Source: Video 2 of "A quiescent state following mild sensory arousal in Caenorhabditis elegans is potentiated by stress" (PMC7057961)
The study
The authors expose young adult C. elegans to cellular stressors such as ultraviolet (UV-C) light, house them singly in the wells of a multi-well device (WorMotel), and test how stress changes the behavioural response to aversive stimuli such as substrate vibration or blue light.

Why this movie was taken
It shows a control animal that was not exposed to UV, for comparison with UV-treated animals given the same stimulus. One worm, wild type in these experiments, is filmed in one square well holding agar medium seeded with E. coli OP50 bacteria. There is no fluorescent marker: illumination is red dark field, so the worm appears bright on a darker background. The device is mounted on a loudspeaker, which delivers one vibration (1 kHz, 1 s) at t = 0. Single panel; 1 frame per s for 2 min; the printed clock gives time relative to the stimulus, from -30 s to 89 s. Scale bar 1 mm.

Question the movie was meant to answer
How does an animal not treated with UV behave before, during and after a brief substrate vibration?

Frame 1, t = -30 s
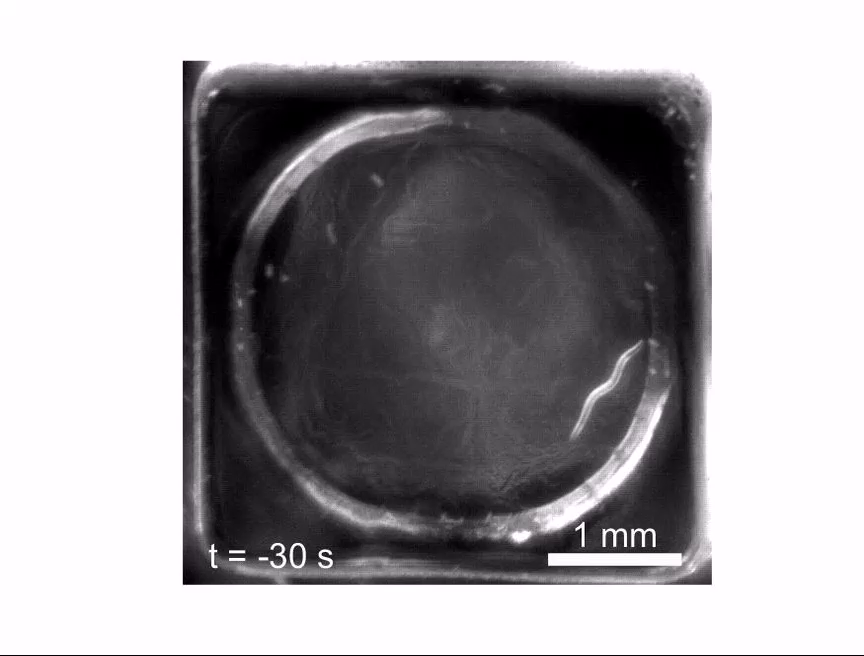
The system is a single young adult C. elegans, roughly 0.9 to 1 mm long, living on a bacterial lawn that serves as its food. It crawls by contracting dorsal and ventral body-wall muscles in alternation, with cholinergic motor neurons exciting one side while GABAergic neurons relax the other, so that bends travel along the body and push against the agar. From other work, substrate vibration is sensed mainly by the touch receptor neurons (ALM, AVM and PLM), whose MEC-4 channels open under mechanical force. These neurons feed the command interneurons that select backward crawling (AVA, AVD) or forward crawling (AVB, PVC), so a vibration usually triggers a reversal or a speed-up.

The experiment asks how this circuit behaves, and for how long, in an animal without UV damage. UV can induce a sleep-like quiescence that depends on the ALA and RIS neurons, so this worm provides the unstressed baseline.

Thirty seconds before the stimulus, the worm lies near the edge of the agar surface, its body holding a shallow wave of several alternating bends. That posture fits crawling, but also a pause in mid-crawl, because a worm that stops can keep its bends. One frame cannot separate these, nor show securely which end is the head.

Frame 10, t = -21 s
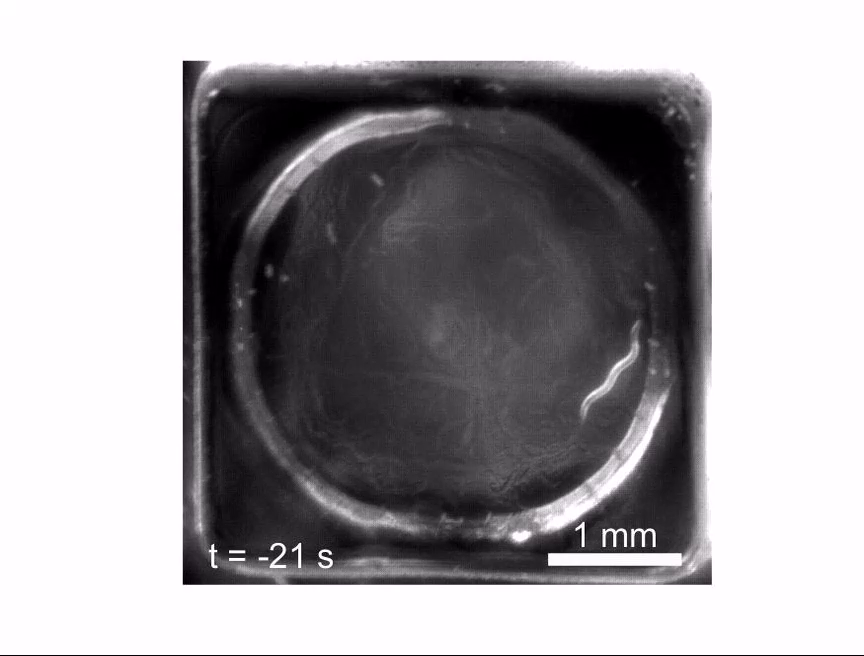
The worm is awake and creeping slowly before any vibration, so the activity is spontaneous. It barely shifts until about -27 s, then moves forward, checks briefly at -24 s and goes on. The end nearest the agar rim swings between the rim and the open lawn, turns to run along the rim by about -23 s, and the rest of the body follows. Both ends advance only about 0.15-0.2 mm in 9 s, near 0.02 mm/s. The pause suggested earlier fits the first seconds, but not the whole interval.

The leading end is probably the head: it steers into a new direction while the trailing end is drawn up close to the body's existing track, as in forward crawling. A slow reversal is not fully excluded. If it is forward, the AVB/PVC-driven B-type motor neurons are probably passing the bends tailward, with proprioception linking each segment to the one ahead.

In other work, worms on food often "dwell", moving slowly with frequent pauses, a state promoted by serotonin; this pace fits that, and quiescence does not.

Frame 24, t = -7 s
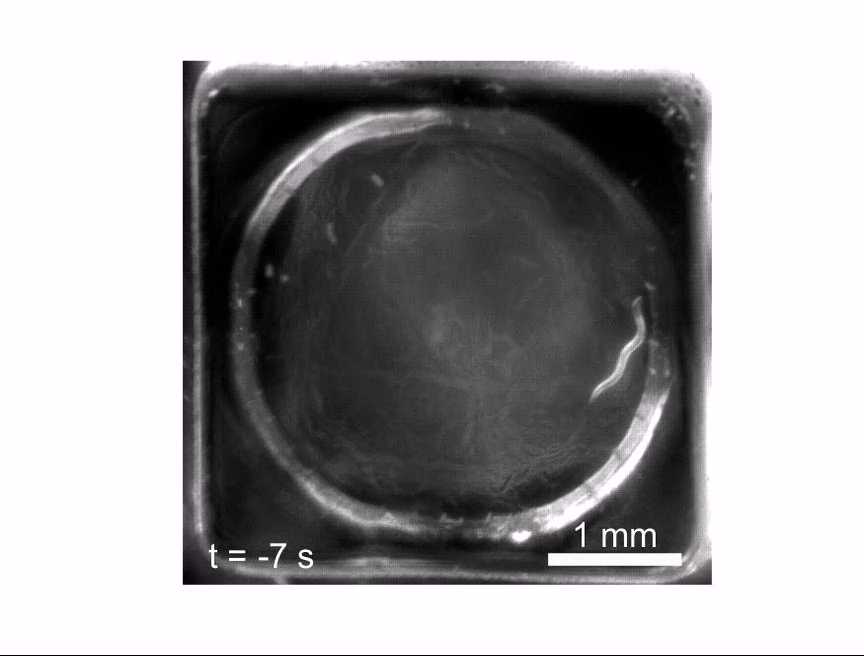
The worm stays awake but low-geared, making slow, intermittent forward progress with the same end leading along the agar rim. Nearly all of the advance comes before about -16 s. The body then holds the same place and bends for some 7 s, until about -9 s, and a small further advance follows by -7 s. Each end gains a little over 0.15 mm in 14 s, about 0.011 mm/s on average, so the earlier pace was not kept up.

The leading tip changes its bend as the worm advances, first toward the rim and then inward, which strengthens the case that it is the head, whose muscles can steer separately from the body.

The pause and resumption fit dwelling on food, probably through weak, fluctuating drive to the forward motor circuit; muscle tone could hold the bends while it rests. A pause of seconds is too brief to call sleep-like quiescence. With no stimulus yet, these pauses are baseline, and the vibration response must be judged against them.

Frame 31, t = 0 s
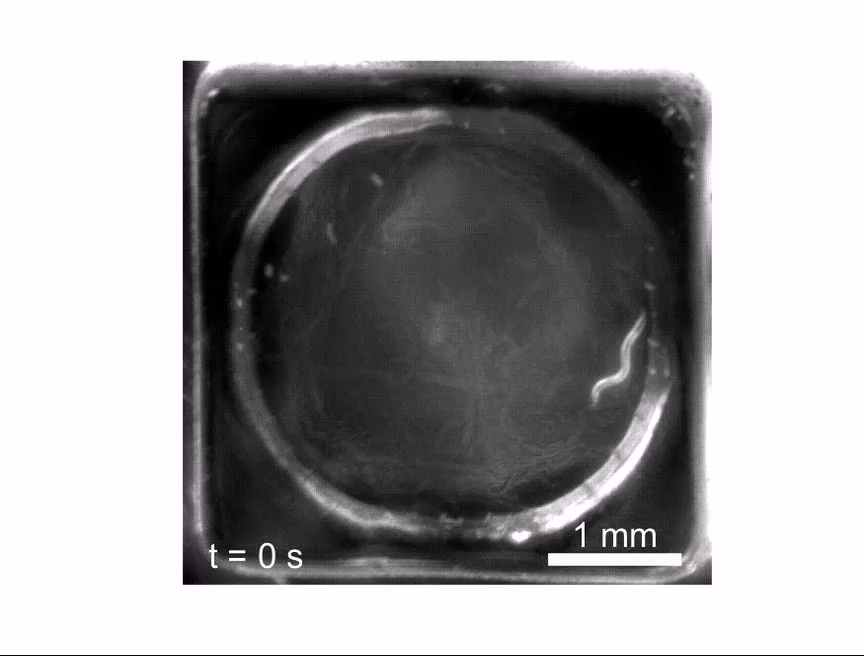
The worm switches from slow forward creeping to backing up, and the first switch comes before the vibration. Its leading end gains about 0.1 mm until -4 s, reaching the agar rim, then withdraws roughly 0.1 mm by -2 s while the body shifts back nearly as far, and the body almost stops at -1 s. This small reversal is therefore spontaneous, or perhaps triggered by the nose meeting the rim through nose-touch neurons such as ASH and FLP.

At 0 s the worm has backed up again, the presumed head retreating roughly 0.1 mm in one second, far above its average creeping pace and about as fast as the step at -2 s. The presumed tail bends sharply and the rear body waves deepen, as expected if AVA/AVD drive A-type motor neurons to start bends at the tail and send them headward. The whole well is displaced by about 3 micrometres in this frame and in none before it, so the vibration has probably already begun. The near-stop at -1 s followed by this renewed retreat fits a vibration response, although one frame per second cannot show whether the second retreat began before or after the stimulus. If the hooked end is actually the head, this would be forward movement.

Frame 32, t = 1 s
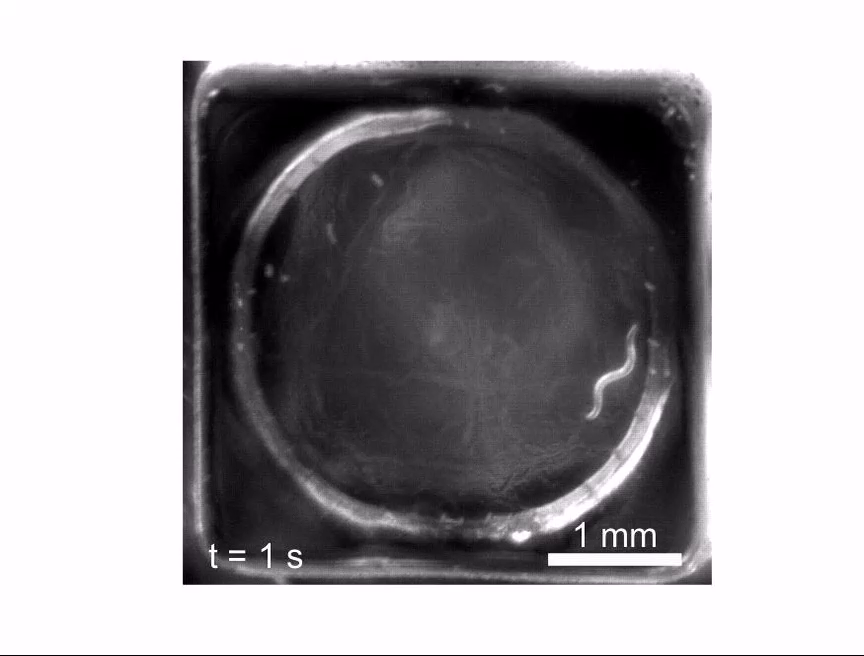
The worm keeps backing up through the second of vibration, so the movement seen at 0 s has become a sustained reversal. Both ends retreat about 0.1 mm in one second, several times its average creeping pace before the stimulus. The body slides back along nearly the same curved path, with its bends staying almost fixed on the agar, while the presumed tail lays down a new, opposite bend. Relative to the body, the bends therefore travel headward, as expected if A-type motor neurons under AVA/AVD are in control.

The sustained speed strengthens the case for a vibration response, probably carried by touch receptor neurons biasing the command circuit toward reversal. The earlier backward movement still means the stimulus may have prolonged or strengthened a reversal already under way. Whichever end is the head, this unstressed animal's motor system is fully mobile during the stimulus, with no freezing.

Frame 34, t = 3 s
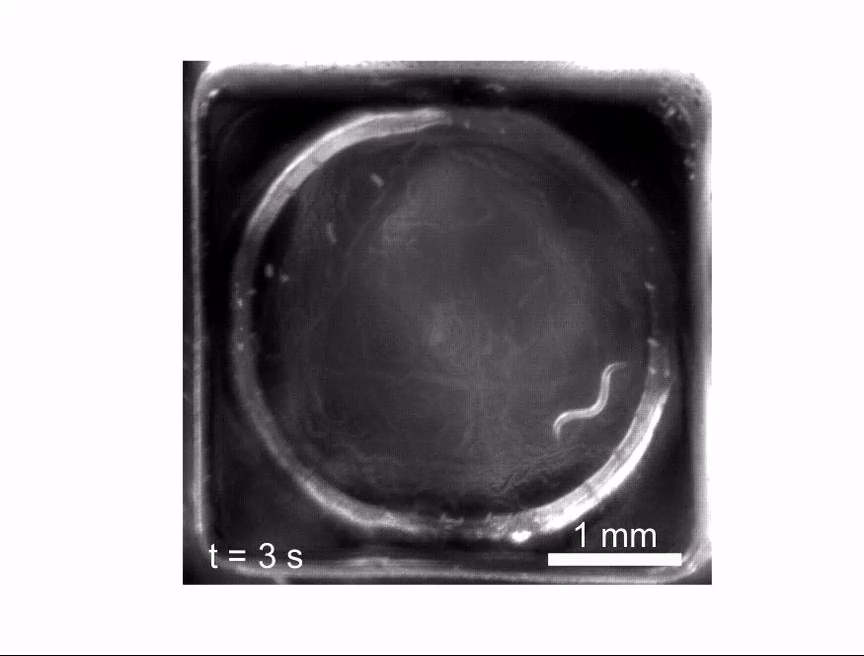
The worm's escape movement outlasts the vibration and speeds up, so the circuit has entered a self-sustaining motor state rather than giving a twitch tied to the stimulus. Both ends travel about 0.3 mm in these 2 s, roughly 0.15 mm/s and about ten times the average pre-stimulus creep, with the fastest step, about 0.2 mm, between 2 and 3 s, carrying the animal inward from the rim. The end now leading, the presumed tail, swings one way by 2 s and the opposite way by 3 s, while the rest of the body follows along nearly the same track. Such rhythmic bending implies alternating dorsal and ventral muscle contraction, probably with AVA still depolarised and driving the A-type motor neurons after touch input has ended.

This long run away from the rim makes a mere continuation of the small earlier reversal less likely. The trailing end looks thin and faint, but the end that led and steered before the stimulus faded in the same way at times, so its taper does not count against its being the head. A reversal therefore fits best, though accelerated forward escape through AVB/PVC is not formally excluded.

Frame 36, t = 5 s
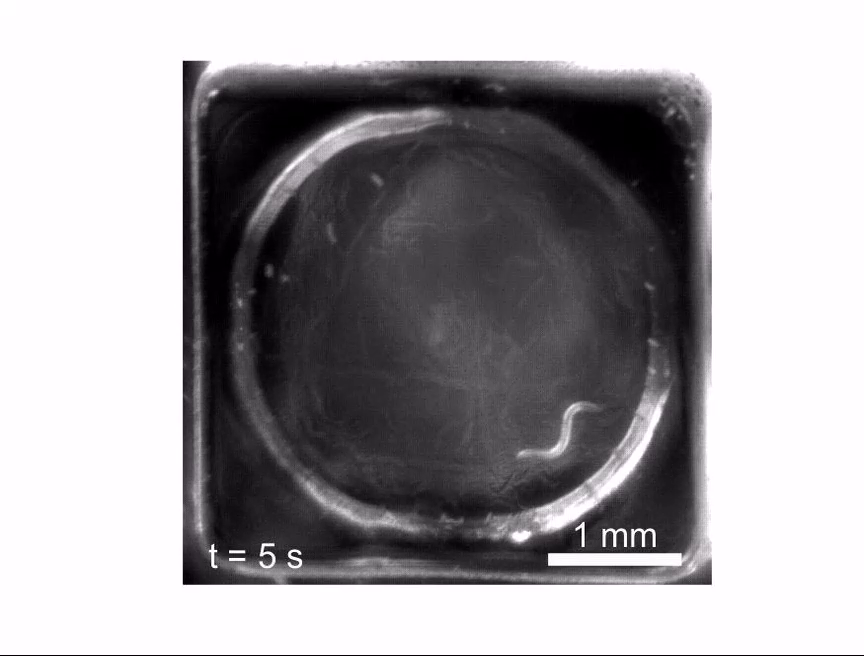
The worm sustains its escape as a full-speed run, still without a sharp turn or a switch of direction. Both ends travel about 0.3-0.4 mm in these 2 s, 0.15-0.2 mm/s, matching the previous pace, so the motor state shows no clear decay 4 s after the vibration ended. The animal has now covered about three-quarters of a body length since stimulus onset, and it runs roughly parallel to the rim rather than much farther inward.

The leading end adds a new opposite bend by 5 s, while the older bends stay almost fixed on the agar as the body slides through them. The muscle wave therefore passes from the leading to the trailing end, gaining thrust with little slip.

This fits a long reversal, probably with AVA and the A-type motor neurons still dominant and new bends starting at the tail. The trailing end again looks faint and pointed, as the steering end sometimes did before the stimulus, so it is still best read as the head; forward escape through AVB/PVC and B-type neurons is the less likely alternative.

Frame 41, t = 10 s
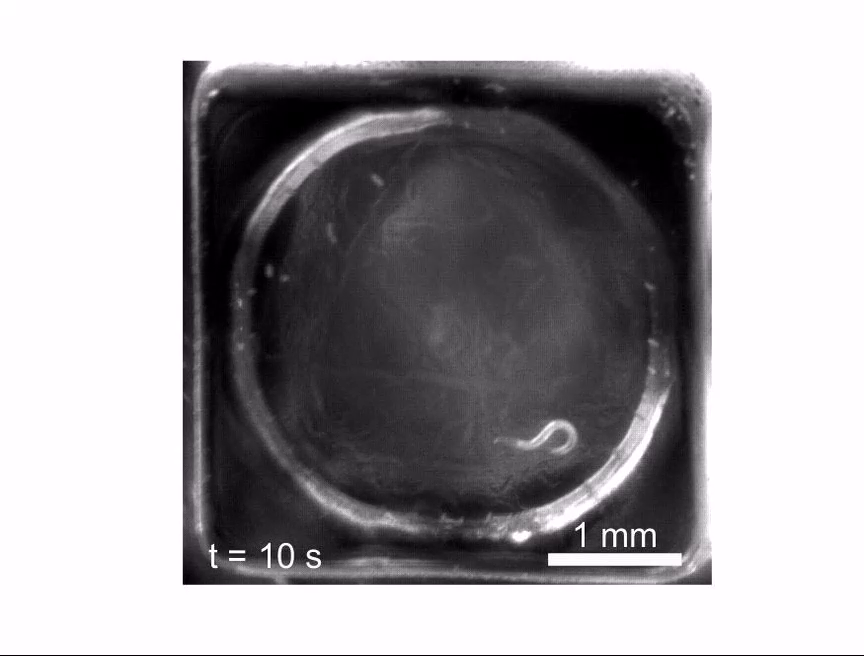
The worm ends its reversal and turns around through an omega turn, replacing retreat with escape in a new direction. It backs up until about 6 s, when the trailing end begins to curl. That end hooks sharply by 7 s, sweeps about 0.3 mm in the next second and closes the body into a loop by 8 s. It then emerges on the far side at about 0.1 mm/s while the opposite end is drawn around the loop behind it. The overlapping strands hide part of the crossing, but before-and-after tracing supports this reading.

The curling end is therefore almost certainly the head, which confirms that the post-stimulus run was a reversal.

Probably AVA drive fell while AVB and B-type motor neurons took over. In other work, touch-evoked reversals of several body bends often end in ventral omega turns, with SMD and RIV neurons implicated in the deep head bend (PMC3614513); the ventral side is not resolved here. The worm now faces roughly the way it was retreating, and has crawled to this point several times faster than baseline.

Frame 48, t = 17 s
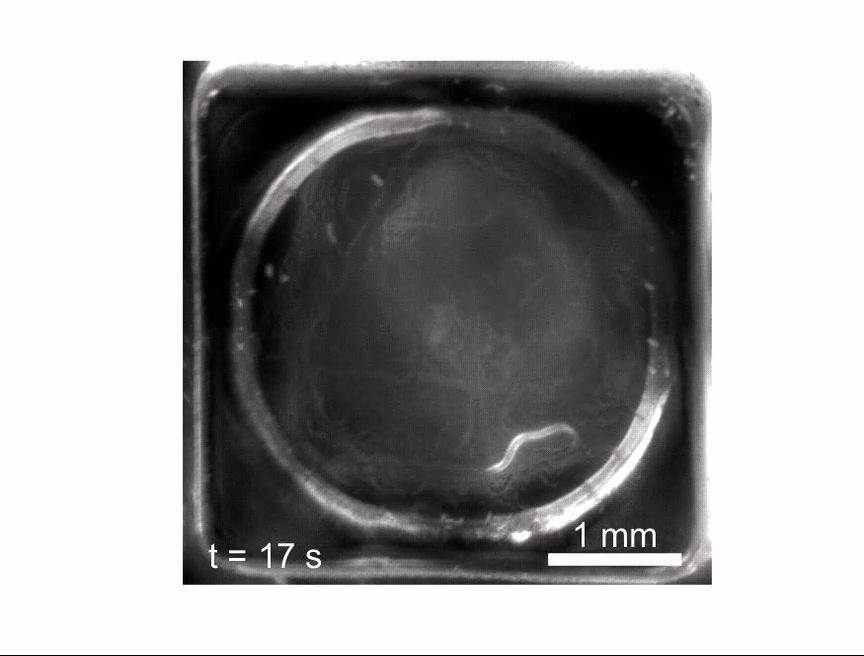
The worm drops out of escape into slow, halting forward crawling, so the vigorous response ends about 10 s after the vibration began. The change is abrupt: from 10 to 11 s the animal holds almost exactly the same looped posture, and the fast crawl that carried it out of the turn does not return. Head and tail each advance only about 0.2-0.25 mm in 7 s, roughly 0.03 mm/s, against about 0.1 mm/s on leaving the omega turn. This is still slightly above the pre-stimulus creep. It barely moves between 13 and 15 s, and most of the later advance comes from 15 to 16 s.

The head bends sharply toward the nearby rim by 12 s, then moves on in short steps, its tip flexing again around 16 s. The tail is drawn along the loop left by the turn, so the deep bend opens as the body passes through it. This tail-following supports forward crawling and the head assignment.

AVB and B-type motor neurons are probably still in charge, but with weaker drive once the escape programme has run its course. The steering probably comes from head motor neurons such as SMD and RMD. The slowing could be a return to dwelling on food; lulls of a second or two do not indicate quiescence.

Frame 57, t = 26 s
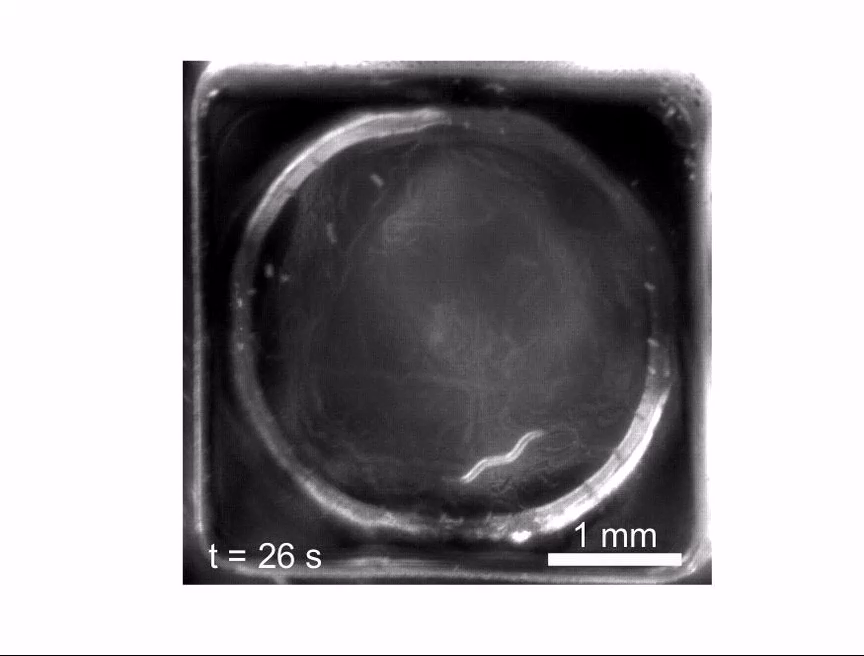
The worm settles further into slow, intermittent forward crawling, so 26 s after the vibration its movement is close to the pre-stimulus pattern. Head and tail each advance about 0.2-0.25 mm in 9 s, near 0.025 mm/s, in two short bursts. The body is almost still until 19 s, moves on until 21 s, halts near 23 s, and moves again from 23 to 25 s, when the head gains much of its ground and the body bends become shallower.

The tip first points along the rim, flexes toward it by 22-23 s, then straightens and reaches on along the rim by 25-26 s, probably through head muscles driven by SMD and RMD while AVB supplies only weak, pulsed forward drive. Steering with little travel fits dwelling and perhaps feeding; pharyngeal pumping is not resolved.

The faint loop behind the tail stays in place as the worm leaves, so it is a track in the lawn or agar; part of what I read as a curved tail at 17 s may have been this track.

The animal shows no renewed escape and no sustained quiescence.

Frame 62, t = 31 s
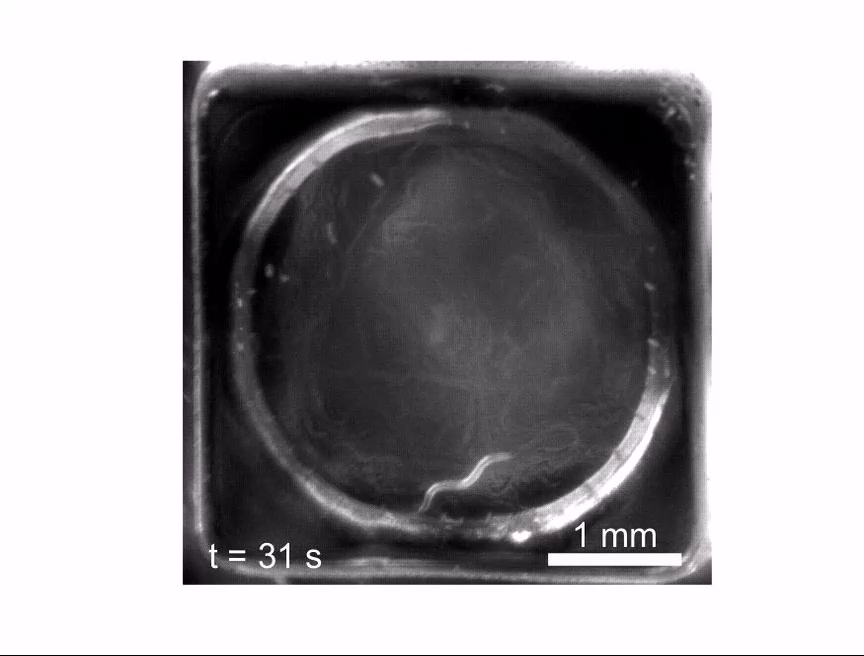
The worm breaks out of its lull into a new forward bout about 30 s after the vibration, so the settling I described at 26 s was a pause rather than a stable return to baseline. The body advances about 0.3 mm in 5 s, roughly 0.06 mm/s. That is more than twice the preceding pace and above the pre-stimulus creep, but well below the escape reversal.

The body surges by 27 s while the head flexes toward the rim, continues more slowly until 30 s as the tip reaches on along the rim, and moves fastest, about 0.1 mm, in the last second. The tip then flexes again toward the rim and the body bends deepen by 31 s. New bends formed at the head and followed by the body indicate renewed AVB and B-type motor drive, with SMD and RMD probably steering.

The bout could reflect lingering arousal from the vibration or a spontaneous swing in forward drive on food. In other work, taps raise forward speed for up to 2 min through FLP-20 peptides from the touch neurons (PMC6162336), but one animal cannot separate these. Either way, the worm is awake and readily mobilised, without sleep-like quiescence.

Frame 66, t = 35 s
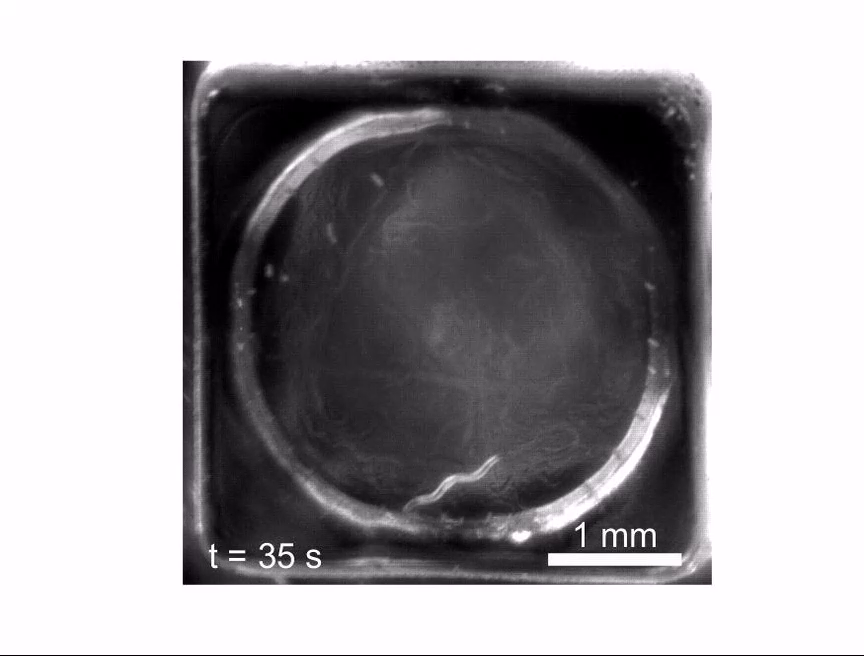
The forward bout ends here, and the worm drops back into a pause 33-35 s after the vibration, so its drive fluctuates from second to second instead of decaying smoothly. Head and tail each advance only about 0.1-0.15 mm, nearly all of it by 33 s. The tail and midbody then hold their place, with shallow bends kept rather than passed along, suggesting that AVB and B-type motor drive has weakened while muscle tone preserves the posture.

The head is still active: by 33 s its tip has swung forward along the rim, and by 34 s it flexes rimward while the body stays put. This fits SMD and RMD neurons moving the head muscles independently of travel, perhaps to explore or feed.

The nose is now close to the rim, where contact could itself inhibit progress through nose-touch neurons. Unlike at -4 to -2 s, no clear reversal follows yet. Stop-start movement like this resembles the pre-stimulus dwelling, and two seconds of stillness is no evidence of quiescence.

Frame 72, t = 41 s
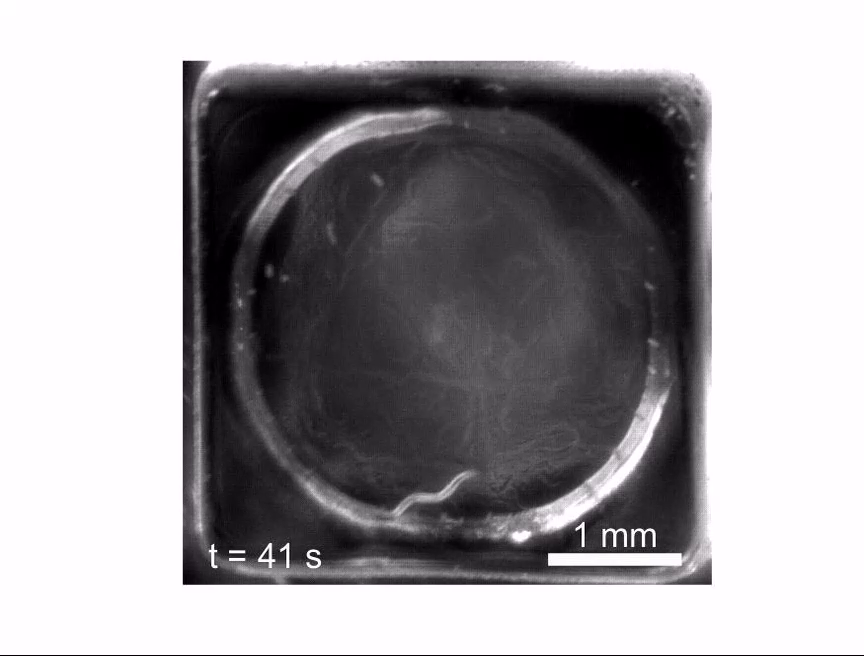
The worm resumes slow forward crawling after its brief pause and probes the agar rim with its head, so nearness to the rim has not triggered a full reversal. The tail advances about 0.2 mm in 6 s, roughly 0.035 mm/s, with most of the gain from 37-38 s and after 39 s. That is slower than the bout near 31 s and only slightly above the pre-stimulus creep.

The head flexes toward the rim by 36 s, swings along it by 39 s, then reaches onto it at 40 s. The visible tip is slightly withdrawn at 41 s, but the tail still moves forward and the body bends deepen. This suggests local head withdrawal or bending, although the bright rim may hide the tip.

AVB and B-type motor neurons probably maintain weak forward drive while SMD and RMD steer. Nose-touch neurons such as OLQ and IL1 could produce brief head withdrawal without recruiting AVA-driven reversal. The worm remains awake and exploratory.

